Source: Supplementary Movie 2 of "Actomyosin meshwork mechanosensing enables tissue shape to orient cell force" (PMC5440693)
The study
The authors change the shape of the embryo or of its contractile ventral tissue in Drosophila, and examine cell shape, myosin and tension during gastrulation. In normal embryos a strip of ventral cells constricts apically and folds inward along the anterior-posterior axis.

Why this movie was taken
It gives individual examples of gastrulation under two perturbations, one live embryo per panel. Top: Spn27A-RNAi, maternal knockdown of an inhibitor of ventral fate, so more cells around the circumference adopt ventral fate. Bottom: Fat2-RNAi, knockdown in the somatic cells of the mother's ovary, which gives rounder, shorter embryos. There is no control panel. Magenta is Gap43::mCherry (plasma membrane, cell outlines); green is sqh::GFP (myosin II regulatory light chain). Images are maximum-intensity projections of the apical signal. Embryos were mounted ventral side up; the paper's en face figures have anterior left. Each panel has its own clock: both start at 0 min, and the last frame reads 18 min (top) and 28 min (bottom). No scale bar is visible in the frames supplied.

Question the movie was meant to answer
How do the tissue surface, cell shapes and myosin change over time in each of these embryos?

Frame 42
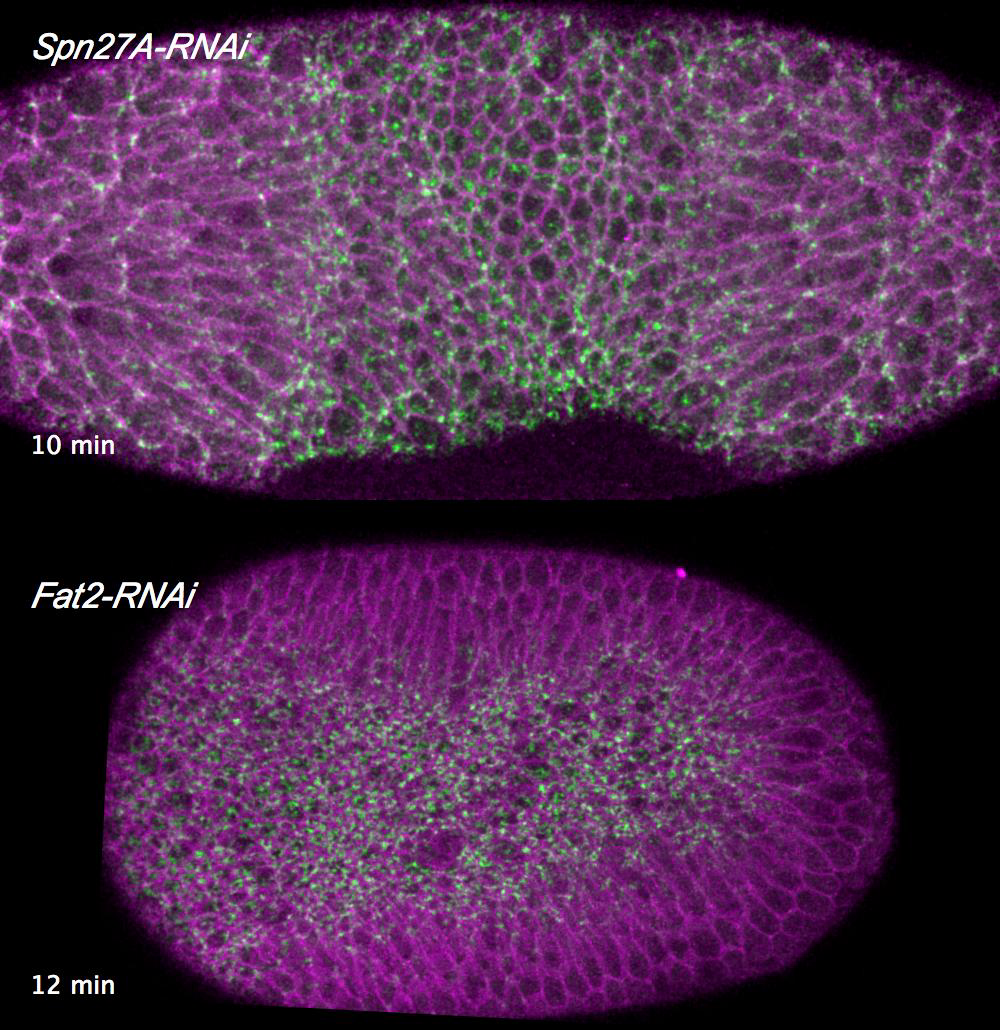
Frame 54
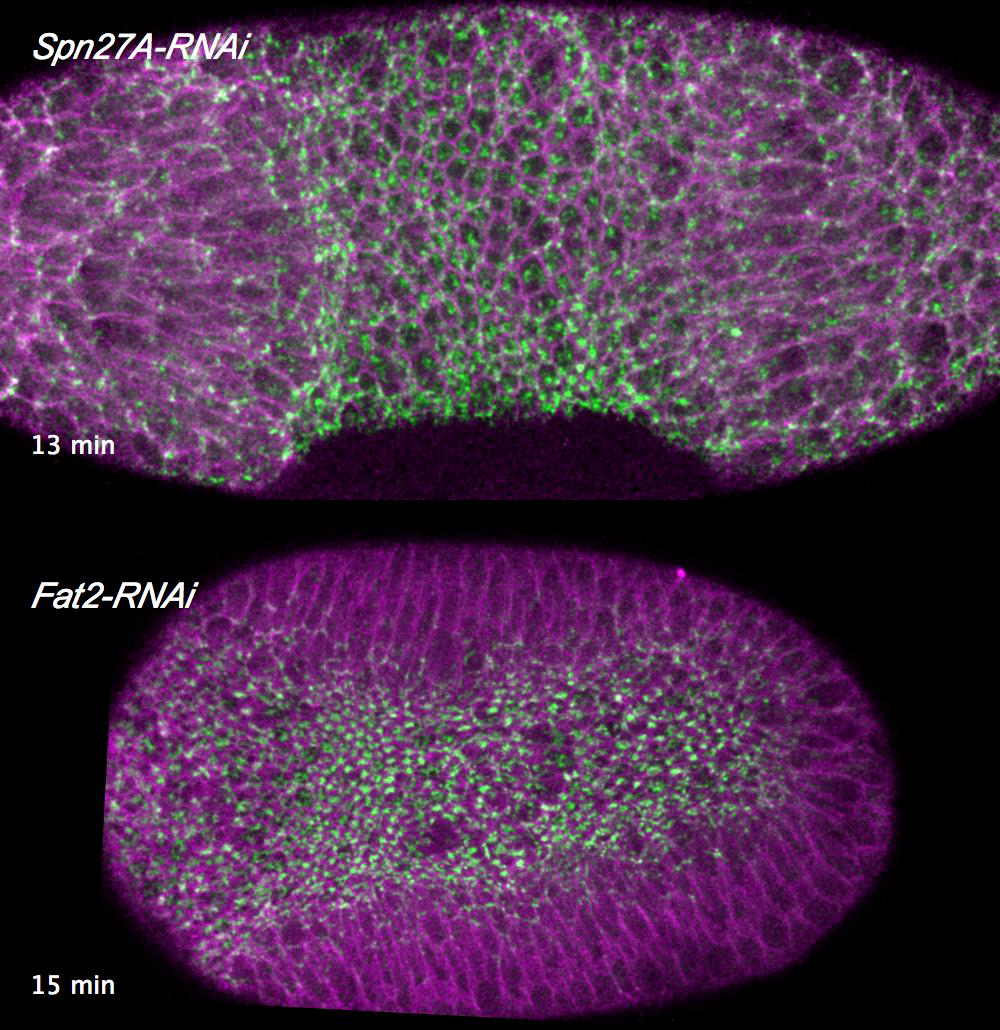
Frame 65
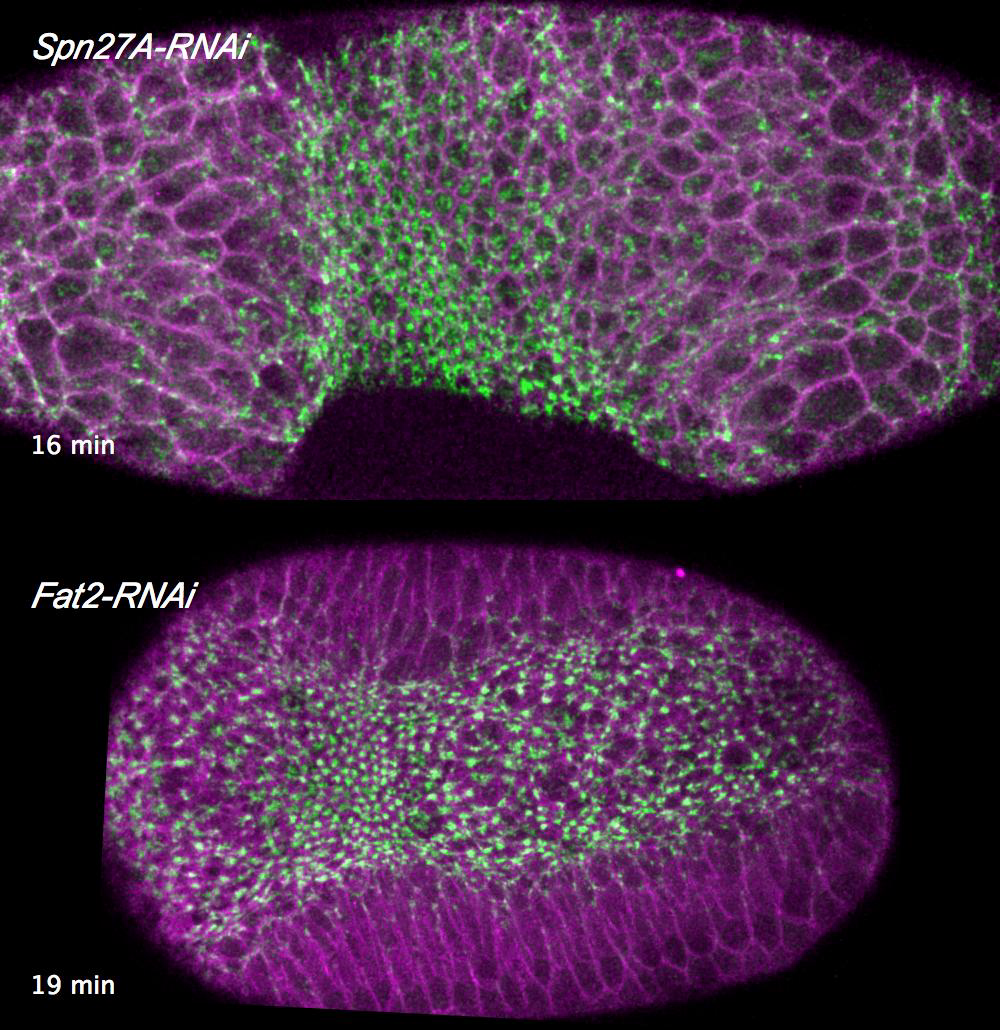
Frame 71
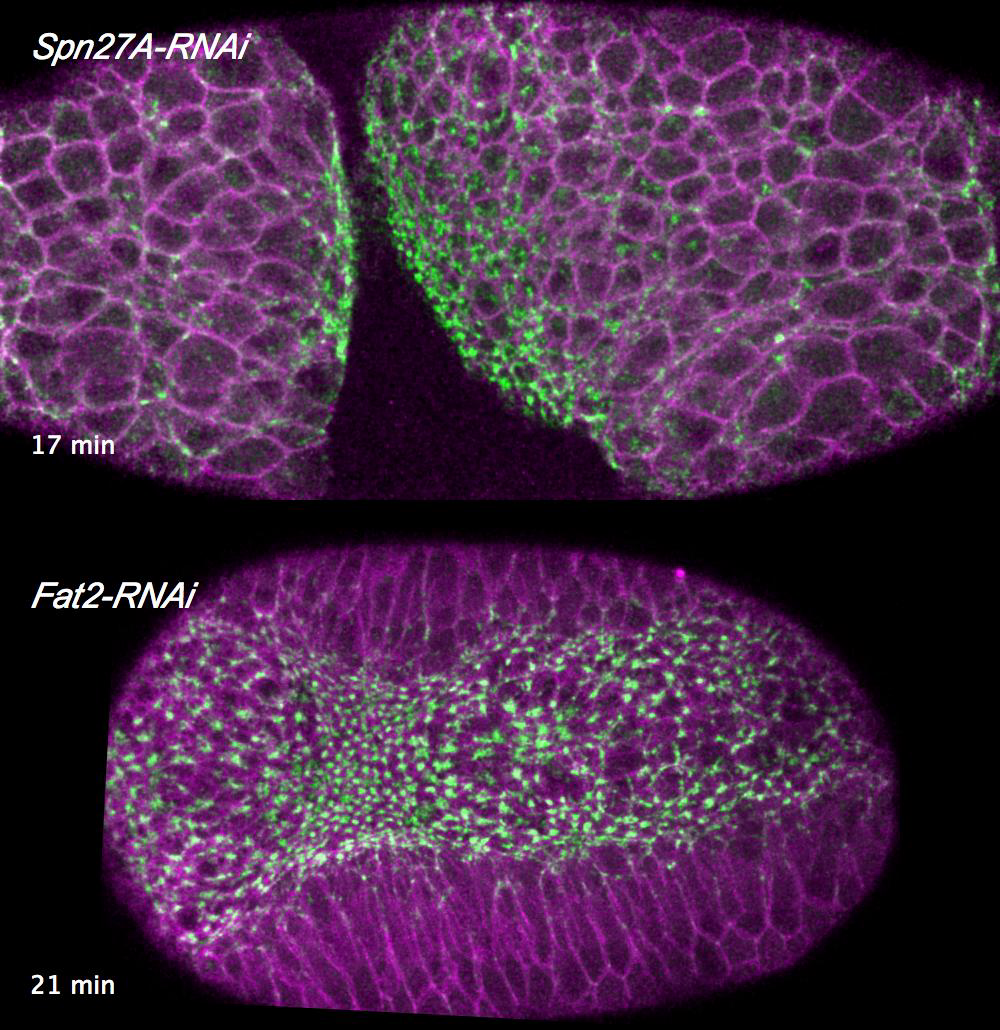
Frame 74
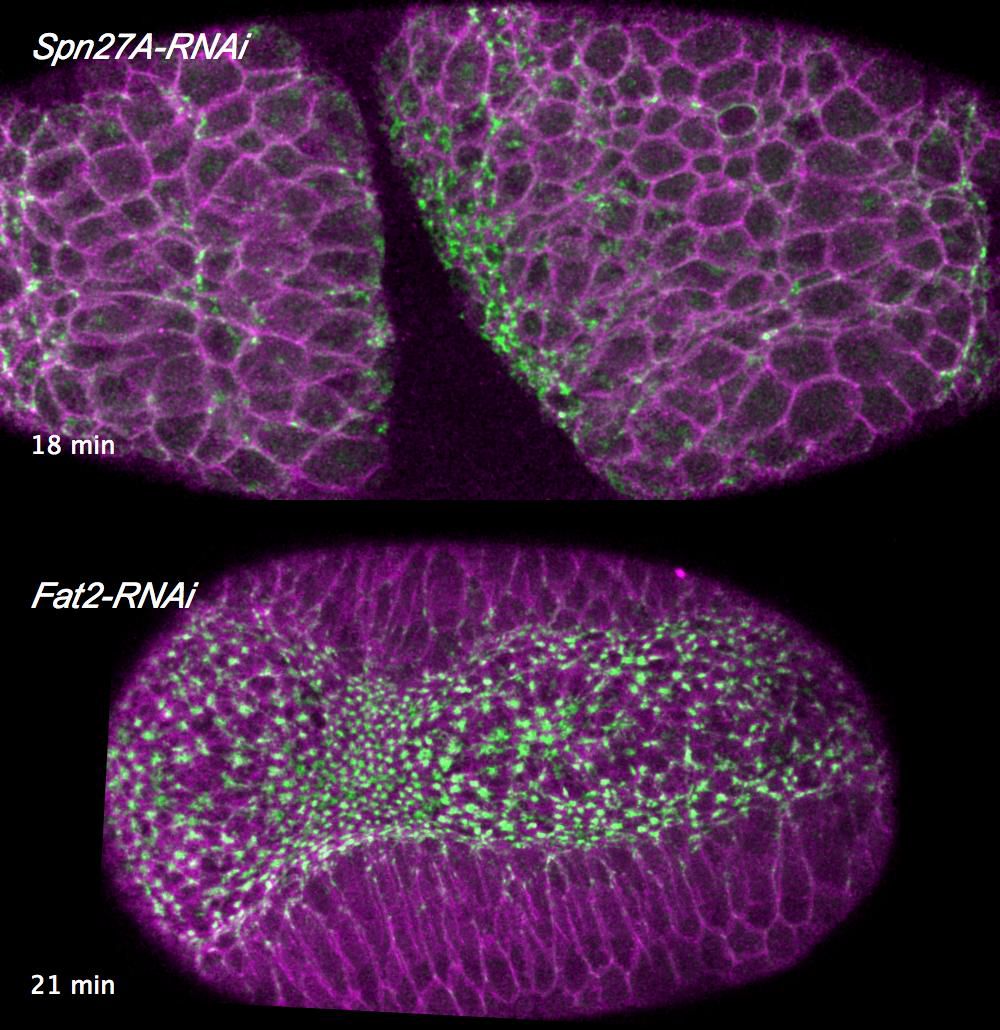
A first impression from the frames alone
Strongest constriction settles in the anterior part of the trunk in both perturbations. Seen: the Spn27A embryo forms a nearly straight circumferential line of crowded, myosin-rich apices anterior to mid-embryo, and the cleft opens just behind it. The Fat2 embryo forms its waist roughly a third of the visible length from the anterior end. Established: the cephalic furrow forms around the head-trunk boundary, roughly a third of the way along the egg, under Eve and Buttonhead. Inference: anterior-posterior patterning may bias where an unstable contractile sheet narrows, in addition to geometry. The Spn27A ends are cropped, so the positional match is only approximate.

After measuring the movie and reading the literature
Sheet narrows near the head–trunk boundary
In the three mutant fly embryos that could be measured (two with too much contractile tissue, one rounder), the contracting sheet shortened strongly about one third of the way from the head, but it did not start folding there in every embryo and the cause was not tested.

Not tested, and needed: no movie marks the head–trunk boundary or removes it, and there are too few embryos to show a fixed position. What follows is a position, not a cause.

Ventral cells of the fly embryo normally constrict and fold inward along the long axis. The first reader saw contraction settle in the anterior trunk of two perturbed embryos and proposed that head–trunk patterning biases it.

Strong shortening about one third along occurs in 3 of 3 measurable embryos: both Spn27A and one Fat2. A transverse line forms in only 1 of the 2 Spn27A embryos. There, a myosin line appears by frame 25, strengthens to frame 70, and lies at 0.30-0.37 of an extrapolated egg length. Three of six flow tests put the strongest shortening at that tissue; the other three put it further back, at 0.40-0.43. The first dent is at about 0.6; the cleft shifts forward only at frames 64-70, when a notch at 0.33-0.37 forms on the opposite edge. Frames after 75 in that panel are repeats. The Fat2 waist is the minimum in 5 of 6 tests, but the posterior end is narrower and later shortens more.

In Movie 1, the second Spn27A embryo shortens most in the anterior third in 5 of 6 tests, yet folds lengthwise, after an indentation at the posterior end. The control's minimum is further back in 5 of 6 tests, although another setting found an anterior one.

My leading reading of the Spn27A line, at about 45%, is the cephalic furrow forming in its usual place and meeting an enlarged contractile domain. The paper reports a-p patterning intact, and fixed Spn27A embryos appear to carry a fold near 0.3, one above the anterior of two ventral indentations (by eye). Eve and Buttonhead set that furrow's position. Against this, the furrow's cells use lateral myosin and the line is seen apically. For the Fat2 waist, geometry, tissue flow or chance are more likely.

The main rival is irregularity: the authors told reviewers that furrow shape varies between embryos and is often asynchronous, and the paper cites this movie for transverse Spn27A furrows. A further indentation near 0.8 in the fixed embryo and the start near 0.6 here argue against one preferred site.

The transverse furrow is therefore in the paper; its position is not plotted in what I read. The nearest outside paper I opened (PMC12527948) already shows folding around this boundary in otherwise normal embryos. What remains is a small positional coincidence, worth one test with a live Eve or Btd reporter, or loss of btd.

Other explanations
1. Irregular, asynchronous furrowing without a fixed address (about 35% for the Spn27A line, 40% for the Fat2 waist). For: authors say shape varies between embryos and is often asynchronous along a-p, irregular in 39 + 35 embryos; second ventral indentation near 0.8 EL in a fixed embryo (by eye); main Spn27A starts near 0.6 EL. Against: a zone near one third in 3 of 3 measured embryos and an indentation there in one fixed embryo, a small number.
2. Geometry, ordinary mesoderm shape or tissue flow (about 10% Spn27A, 30% Fat2). For: the Fat2 waist sits between a broad anterior end and a trunk that stretches backward. Against: a sharp straight line is not expected from smooth curvature (inference).
3. Viewing artefact: roll, apical projection, cropping (about 8% Spn27A, 10% Fat2). For: myosin is strongest at the lower edge, so the Spn27A embryo is probably rolled; positions are extrapolated. Against: tracked tissue shortens before it leaves view.
4. Tear rather than fold (about 2%, Spn27A). Against: both cleft lips look smooth and membrane-lined.

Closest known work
PMC5440693 (source, opened): same embryos, reports transverse and irregular furrows; no a-p location or patterning cause found. PMC12527948 (opened in passages), the nearest outside paper: cephalic furrow at the head–trunk boundary set by btd/eve; without it, later ectopic folds form around that boundary at variable positions. Same: the boundary as a preferred folding site. Differs: normal DV fate and egg shape. Left as new: only an approximate position, near that boundary, of the line and waist in ventralized and round embryos. Abstracts only, not opened: PMC12527943, PMC9187723, PMC4846315. Six searches found no closer case; older papers outside the open set may contain one.

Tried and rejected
Mean green along x gave no Fat2 waist peak; I then used band width and tissue flow. Watershed areas are noisy and only weakly support smaller apices. Ellipse fit of the Movie 1 control implied an implausibly long embryo, so its EL positions are not used. Flow minima depend on row band and setting, and are reported as counts. I considered whether the Fat2 lateral notch (about frames 80-95, x about 535 px) is the cephalic furrow in a reversed embryo; trunk tissue flows right as in germ-band extension, which supports anterior left. The notch stays unexplained and does not fit a cephalic furrow at the waist.

